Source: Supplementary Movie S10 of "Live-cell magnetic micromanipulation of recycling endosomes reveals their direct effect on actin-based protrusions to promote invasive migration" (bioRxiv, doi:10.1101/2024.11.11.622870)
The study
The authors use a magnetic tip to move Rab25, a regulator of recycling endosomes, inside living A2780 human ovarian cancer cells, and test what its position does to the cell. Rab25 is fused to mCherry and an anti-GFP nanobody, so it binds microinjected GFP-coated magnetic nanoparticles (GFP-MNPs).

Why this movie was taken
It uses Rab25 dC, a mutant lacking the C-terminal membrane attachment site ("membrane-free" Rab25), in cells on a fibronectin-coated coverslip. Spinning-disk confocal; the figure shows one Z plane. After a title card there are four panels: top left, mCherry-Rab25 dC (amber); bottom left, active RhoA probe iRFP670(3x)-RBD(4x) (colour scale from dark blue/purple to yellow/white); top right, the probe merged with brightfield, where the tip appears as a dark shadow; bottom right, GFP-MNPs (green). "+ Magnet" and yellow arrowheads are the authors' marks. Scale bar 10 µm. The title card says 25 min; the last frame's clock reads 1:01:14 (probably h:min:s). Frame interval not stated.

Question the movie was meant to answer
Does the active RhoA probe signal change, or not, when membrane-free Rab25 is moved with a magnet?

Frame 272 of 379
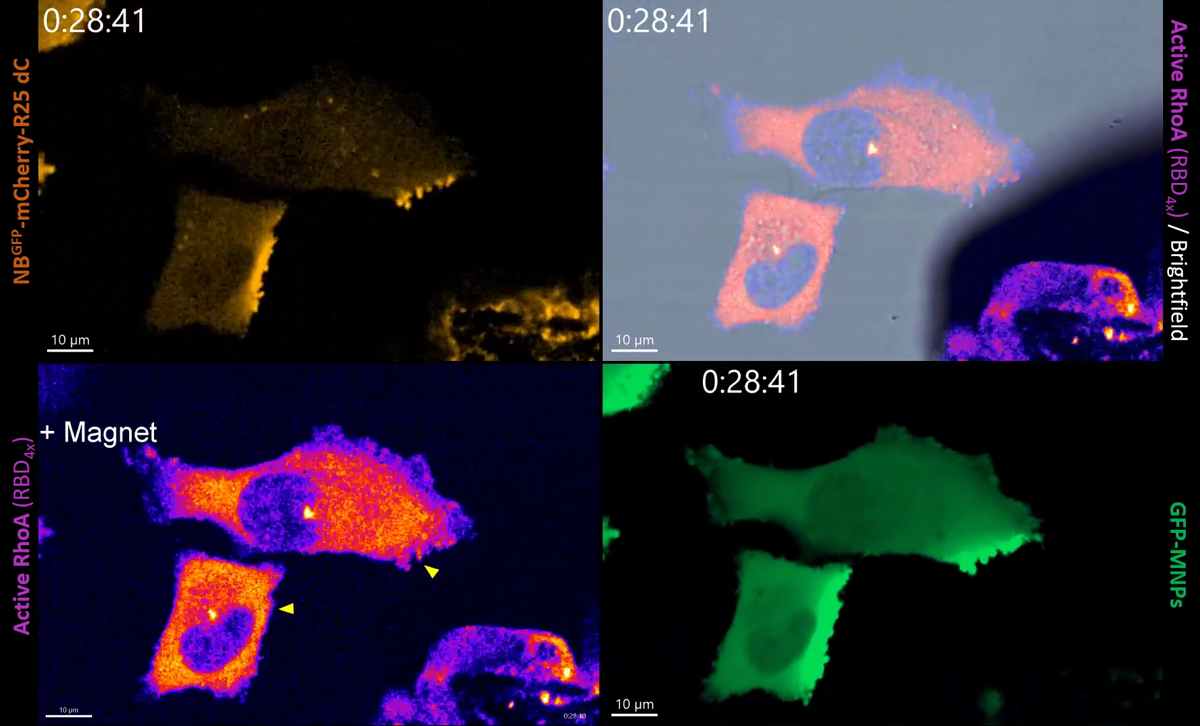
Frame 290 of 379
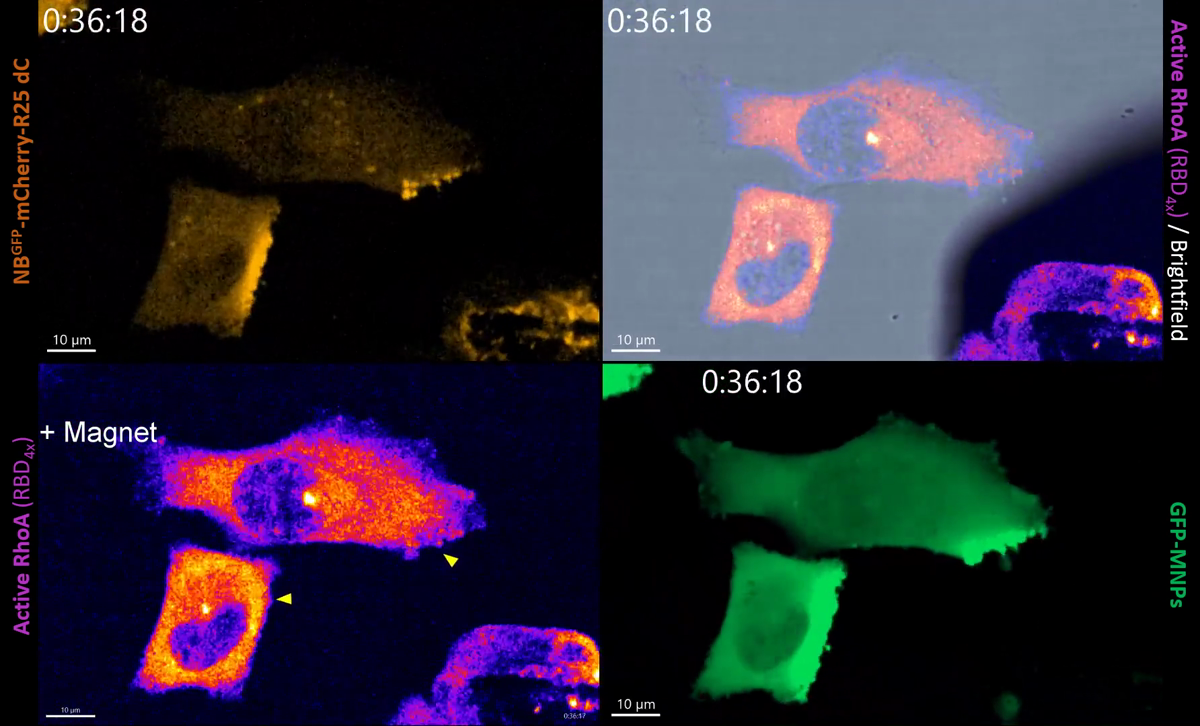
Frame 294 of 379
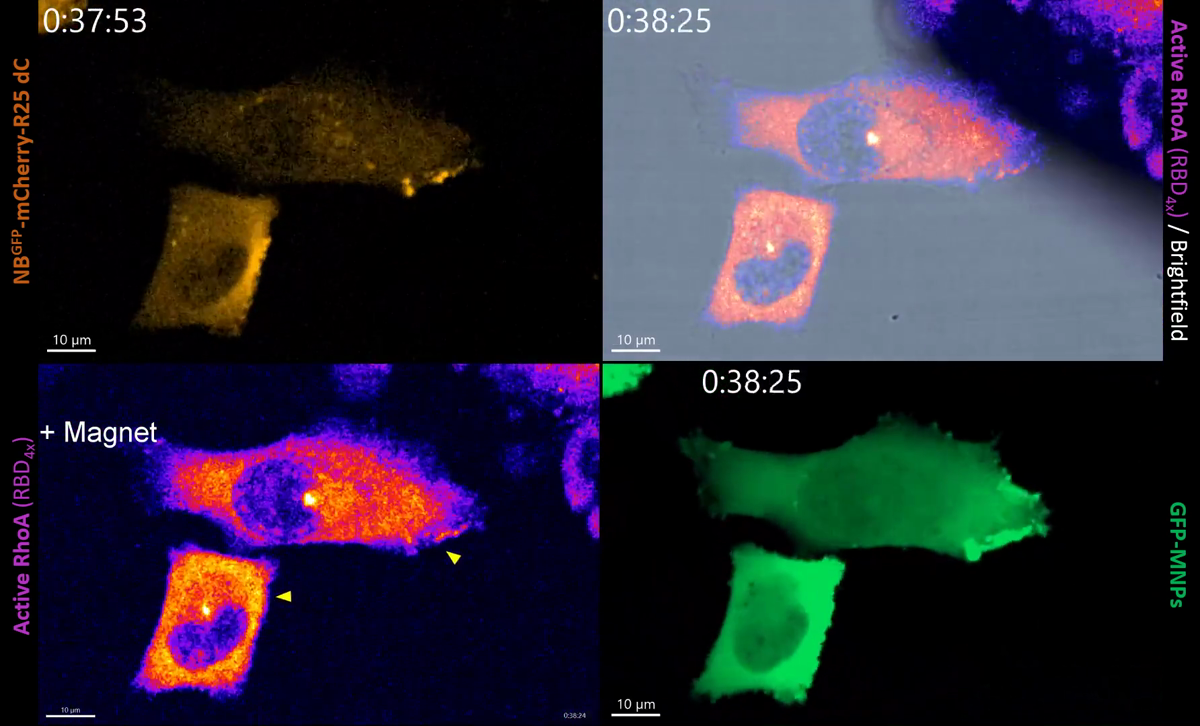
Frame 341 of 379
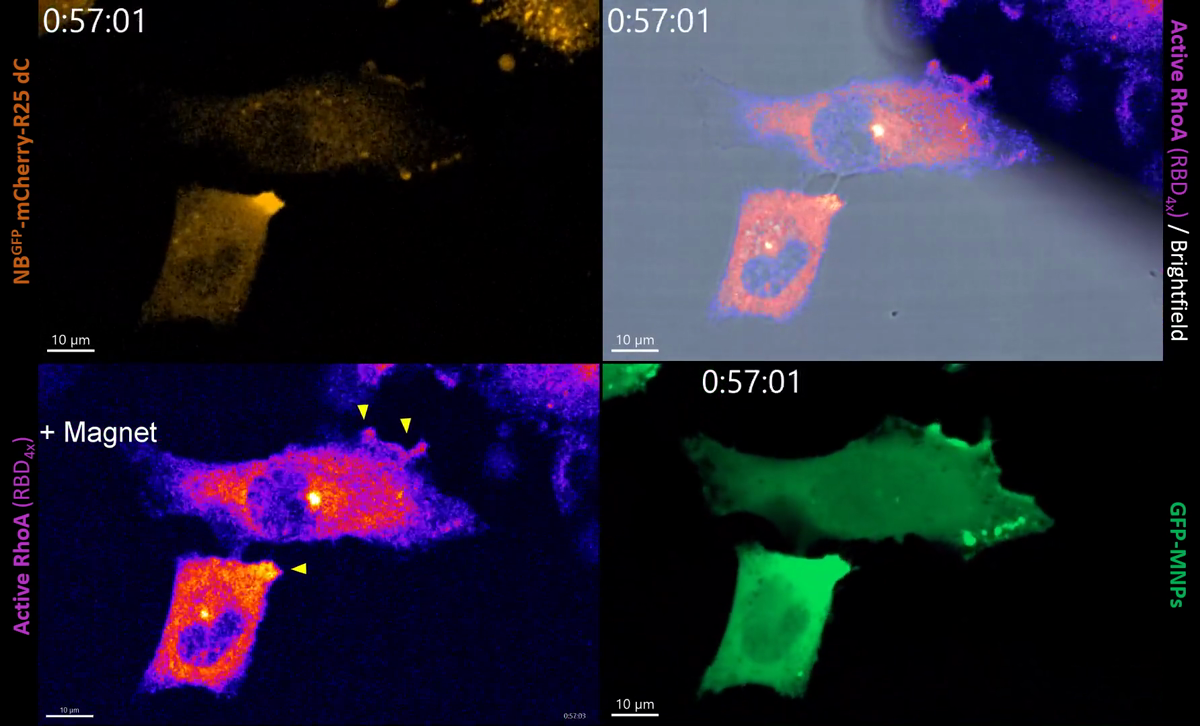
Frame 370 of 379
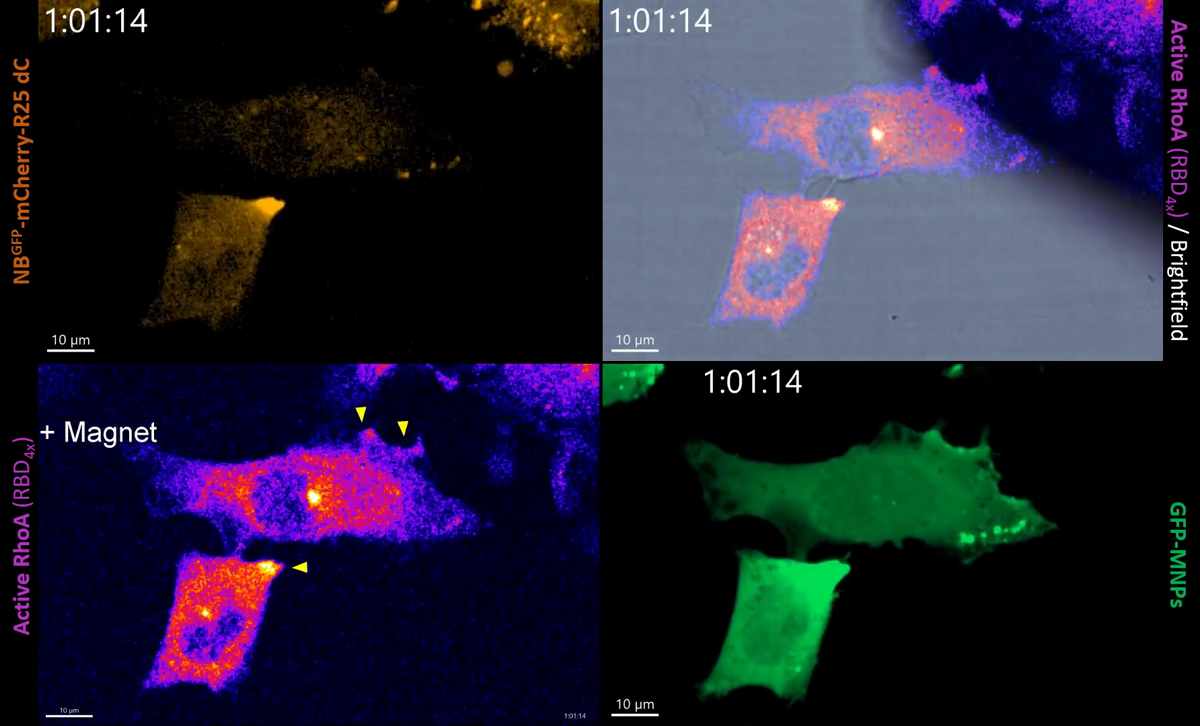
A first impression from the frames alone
Active RhoA probe rises late at a corner packed with membrane-free Rab25. Seen: Rab25 dC and GFP-MNPs reach this corner by about 45 min, but the RBD probe there climbs clearly above the cell body only from about 50 min. By the notes' measurement it ends near 1.7 times body level, while the body and the unloaded corners dim. This goes against the null result expected of the membrane-free mutant, and bleaching or focus drift alone should not brighten one corner. Inference: the lag could reflect slow recruitment of a Rho activator once the Rab25 is dense enough, a mechanosensitive Rho response to sustained pulling on the cortex, or slow compaction of membrane and cytoplasm. The second pull spread the cargo along a whole side with no matching rise, so local density or force may matter more than the presence of the protein.

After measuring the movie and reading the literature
RhoA probe lags Rab25 at one corner
In one cell, in one of three magnet pulls, a fluorescent probe for active RhoA built up slowly at the corner where membrane-free Rab25 was packed, about ten minutes behind the Rab25; the paper already plots this rise but calls it rapid, and whether Rab25 caused it was not tested.

The decisive controls are missing: no inert marker, non-binding probe, Rab25-free particles or Rho inhibitor was imaged with this probe. What follows concerns one corner of one measured cell, in one of three pulls.

Rab25 normally rides on recycling endosomes. Here a mutant that cannot attach to membrane is dragged by magnetic particles to one edge of a cell, while a largely cytosolic probe that sticks to active Rho is watched. The first reader saw the probe brighten late at the upper right corner and thought this contradicted an expected null.

The brightening is real. After approximate inversion of the colour scale, the corner-to-body ratio rises from 0.69-0.78 at 35-38 min to 1.43 at 61 min, the brightest tenth to 1.8, while the body dims and other corners stay below 0.85. From frame 302 to 353 it climbs almost linearly (rho 0.97). Rab25 makes half its rise by about 39.5 min; the probe takes until about 51. Clipped display exaggerates the gap, but the source plot shows the same order. The probe starts with the cargo and ramps slowly rather than switching on.

The null premise is wrong. The paper states that moving membrane-free Rab25 gave a 'rapid local increase', and Figure 6E plots this very corner; the published version repeats it. Left unsaid is that the plotted probe trails the cargo, and that two earlier pulls of the same cell lack a comparable rise. In the first, Rab25 reached 1.6-2.4 times body with the probe at 0.80-0.94, apart from a brief small rise of the brightest pixels to 1.30 at 3 min. In the second, a side loaded about threefold differed from the unloaded side by at most 0.09. Presence and duration of Rab25 therefore do not suffice.

The third pull appears densest, so a density or force dependence is possible. But the cell's outline shrinks by about 19% in step with the rise, the corner becomes a blunt knob, the ratio starts from a low point (0.87 at 26 min, during zoom), and all channels step when the tip moves. Filling a thin corner should bring it to body level, not beyond, which leans towards real enrichment; crowding or folded membrane could add to it.

Seen: a slow local enrichment of probe. Untested: that it is Rho-GTP, and that Rab25 causes it. No other opened movie pairs this mutant with this probe. Verdict: a confirmed signal already plotted by the authors, with a caution that 'rapid' is generous and that one of three pulls carries it.

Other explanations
1. Compaction or thickening of the corner (about 35%). FOR: mask area falls about 19% (14,800 to 12,060 px, rho -1.0 with time) exactly as the probe climbs; the corner turns from ruffled to a blunt knob; the probe is largely cytosolic. AGAINST: filling a thin corner should approach 1.0, not 1.43 mean and 1.8 peak; other corners do not follow. Crowding, organelle exclusion or folded membrane could exceed 1. Untested.
2. Force-dependent Rho activation by pulling on the cortex, Rab25 only a handle (about 15%). FOR: slow ramp, one corner concentrates force, thin strands link it to the neighbour in brightfield. AGAINST: no direct evidence; no particles-only control with this probe. Untested.
3. Optical artefact: bleed-through, focus or scaling (about 5%). FOR: all channels step at the tip move, just when the source plot starts to rise. AGAINST: the later ramp is local, and 3x mCherry along the side in pull two gave a probe difference of at most 0.09.
Remaining about 5%: other, including coincidence unrelated to the magnet.

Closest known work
Nearest: the published version, PMC12227070 (opened), Sci Adv 2025: same sentence, same Fig. 6E and Movie S10, mechanism 'yet to be determined'. Left as new: only the unstated lag and the lack of a comparable rise in 2 of 3 pulls of this cell.
PMC8445605 (opened in passages): localization-based Rho biosensor; same probe class, notes that unbound cytosolic sensor can hide the bound pool. No Rab25, no magnets.
PMC4592971 (abstract only): plasma-membrane RhoGEF rapidly activates RhoA; different trigger.
PMC3929014 (abstract only): review of force-regulated RhoA; general support for the force rival.

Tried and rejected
Bleed-through as main cause: rejected, since about 3x cargo along the side in pull two gave a probe difference of at most 0.09. Focus or exposure step at the tip move: real in both cells but global and before most of the ramp. Bleaching: wrong sign. Sharp late switch: rejected, the ratio ramps from about 39 min. Movies S1, S3, S9 opened and viewed, not measured: none is a volume control for this probe. Not done: measuring the upper cell's loaded bumps (thin, few pixels) and digitising Fig. 6E (read by eye).

